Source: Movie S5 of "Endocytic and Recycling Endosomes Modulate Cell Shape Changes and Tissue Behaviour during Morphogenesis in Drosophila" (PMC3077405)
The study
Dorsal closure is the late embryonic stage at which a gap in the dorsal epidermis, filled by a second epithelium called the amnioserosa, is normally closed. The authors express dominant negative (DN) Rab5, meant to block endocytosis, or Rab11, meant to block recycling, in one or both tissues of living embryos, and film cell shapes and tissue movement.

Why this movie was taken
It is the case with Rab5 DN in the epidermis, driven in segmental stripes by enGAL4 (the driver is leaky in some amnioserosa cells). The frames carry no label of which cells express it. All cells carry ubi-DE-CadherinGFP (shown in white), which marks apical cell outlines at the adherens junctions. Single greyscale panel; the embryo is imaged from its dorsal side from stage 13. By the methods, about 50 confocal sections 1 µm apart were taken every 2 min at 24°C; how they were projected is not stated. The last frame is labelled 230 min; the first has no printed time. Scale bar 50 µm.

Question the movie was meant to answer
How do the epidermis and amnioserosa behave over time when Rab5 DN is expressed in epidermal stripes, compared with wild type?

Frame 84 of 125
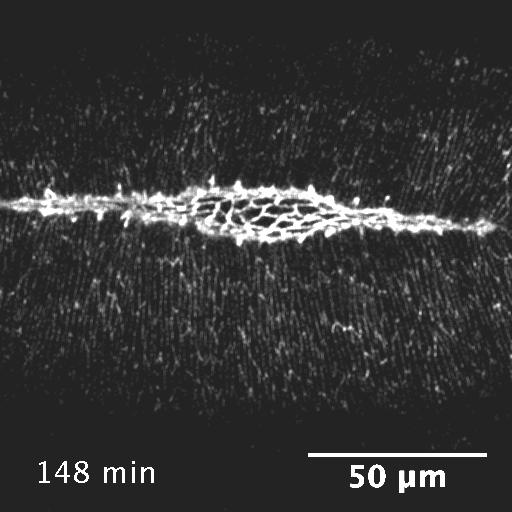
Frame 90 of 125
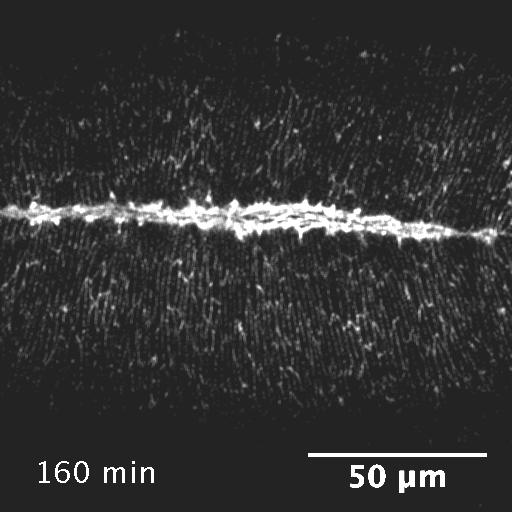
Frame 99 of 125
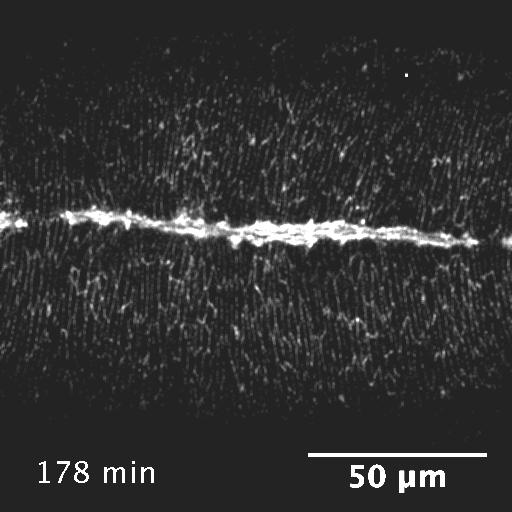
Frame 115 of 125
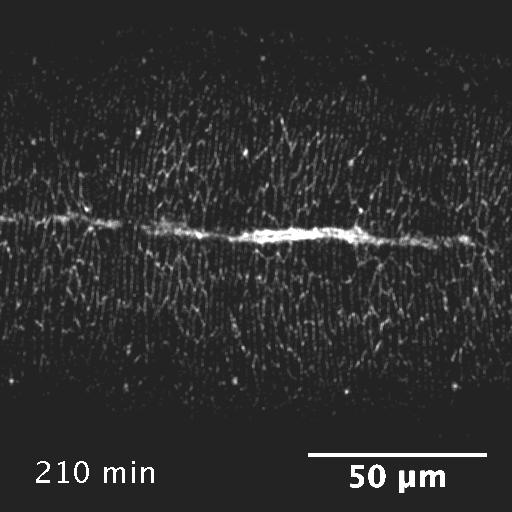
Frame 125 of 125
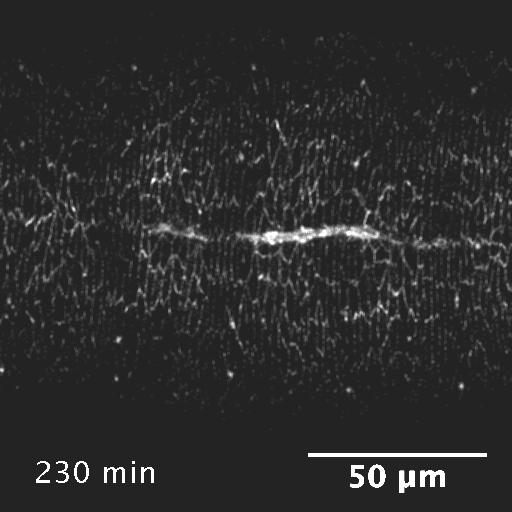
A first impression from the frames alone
Wide, zigzag epidermal cells emerge in repeated patches after the flanks have met. Seen: late in closure, patches of wider, kinked or rounded outlines alternate with straight, narrow cells, roughly 30 µm apart and loosely matched across the midline. Earlier, the near flank was mostly aligned. Inference: Rab5 DN stripes may keep excess cadherin junction that buckles only when closure tension falls, so the defect would appear late although the block is early. Clearer late imaging of the flattened dorsal surface could also reveal cells that were already irregular. Expression is unmarked.

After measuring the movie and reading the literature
Kinked skin bands: late start not shown
In one fly embryo, repeating bands of brighter, more kinked skin cells stand out on one flank after the back has closed, but the same bright bands tended to be more kinked before closure too, and bright bands at the same spacing occur in a wild-type embryo, so a late Rab5-specific buckling is not shown.

The tests that would decide this could not be run: there is no stripe marker, no wild type filmed after closure at this resolution, and the flank was too dim to track cells. All numbers below come from one embryo.

After the flanks meet, kinked, branched outlines alternate with straight narrow cells on the near flank. They repeat at the segment pitch, about 32 µm, and oblique junctions and cadherin brightness peak together midway between segmental dots. Bright columns are more oblique than dim ones in 5 of 5 late frames, p<0.05 in 3 of 5. That part is seen. Widening is not established (p<0.05 in 0 of 5), nor is kinking on the far flank (0 of 3). Brightness matches across the midline; kinking does not.

The claim of late emergence is not supported. Bright columns are also more oblique in 9 of 9 frames before closure, p<0.05 in 4 of 9, and the bright bands persist through the movie. Kinked cells can be seen in bands at frame 60. Against this, hand-picked boxes at frame 60 do not separate bands from gaps, and the late-patch columns, untracked, rise from 0.20-0.27 at frame 85 to 0.31-0.36 at 122. So the irregularity does increase late; it does not start there by the column measure.

Nothing here ties the bands to Rab5 DN. Wild-type S4 has bright bands at 31 µm, with bright columns more oblique beside the leading edge in 7 of 7 frames, though p<0.05 in only 2 of 7 and 0 of 7 farther away. Its bright cells look straight, its obliquity folds out of step with brightness, and its band phase agrees with this movie only if body orientation is reversed. S2 and S3, with the block aimed at the amnioserosa, show bright segmental bands after closure by eye.

The source figures that name this genotype (2, 3, S2, S3) show no such defect; Fig. 3E stops at 120 min and 2L is mid-zippering. Stripes drawn there are about half as wide as the late patches. The nearest precedent opened describes segment borders as relaxation compartments in normal closure. My best guess, about 55%, is normal segment pattern becoming easier to see as the back flattens and stretch falls. Persistent excess junction in Rab5 DN stripes remains possible and untested.

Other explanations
1) Rab5DN stripes are more kinked throughout, partly masked by stretch at the end of closure (about 25%). For: contrast at frames 35-55, weak at 75-85, back at 110-122; higher obliquity than S4. Against or missing: expression is unmarked; the stripes drawn in Fig. 2K/L are about 0.25-0.35 segment wide, read by eye from fixed embryos, the late patches about 0.6 segment, so they could overlap but do not match in width; frame 60 hand boxes show no clear difference. 2) The first reader's version, a defect seen only after tension falls (about 5%): the 9 of 9 pre-closure frames speak against it; the late rise in obliquity (0.20-0.27 at frame 85 to 0.31-0.36 at 122 in untracked columns) speaks for some late change. 3) Imaging or analysis effect as sole cause (about 15%): beaded dim junctions inflate obliquity, brightness affects ridge detection, and the view changes as the back flattens. Branched outlines in the averaged frames argue against pure noise. 4) Intercalation at segment borders (mixer cells, PMC2882433): may add irregularity beside the seam; not tested, and unlikely to fill patches about 60 px wide and deep.

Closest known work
Nearest opened: PMC2882433 (passages). Same: in normal dorsal closure the segment border becomes a repeated local relaxation compartment. Differs: it concerns intercalation at the leading edge and the border, not kinked patches over half a segment after closure, and not Rab5. PMC9148979 (passages): tension in the lateral epidermis rises during closure, and Rho V14 in engrailed stripes makes stripe cells isotropic; same driver, different perturbation, no post-closure kinking in the passages read. PMC3077405 (source, opened): reports no defect for this genotype. PMC4760304 and PMC2763285: search listing only, not opened. Left as new: only a description of late kinked bands on one flank of one embryo, with no cause established.

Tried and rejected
A first orientation map gave opposite brightness-obliquity relations in the two flanks (lower detrended r=0.55, upper r=-0.51). I replaced it with 5-frame flow-aligned means, which still show no far-flank contrast, so the disagreement between flanks stands. The first leading-edge finder failed on some columns before about frame 30 and was replaced. S4 frame 145 was dropped because its edge failed (LE 310). Automatic dot detection was cluttered, so dots were chosen by hand. Hand-box check of the metric was only partly successful: 3 of 4 late patches clearly exceed their neighbouring trough, and frame 60 bands do not separate from gaps. No repeated frames (minimum difference 7.4). Cells were not tracked and contour length over end-to-end distance was not measured.

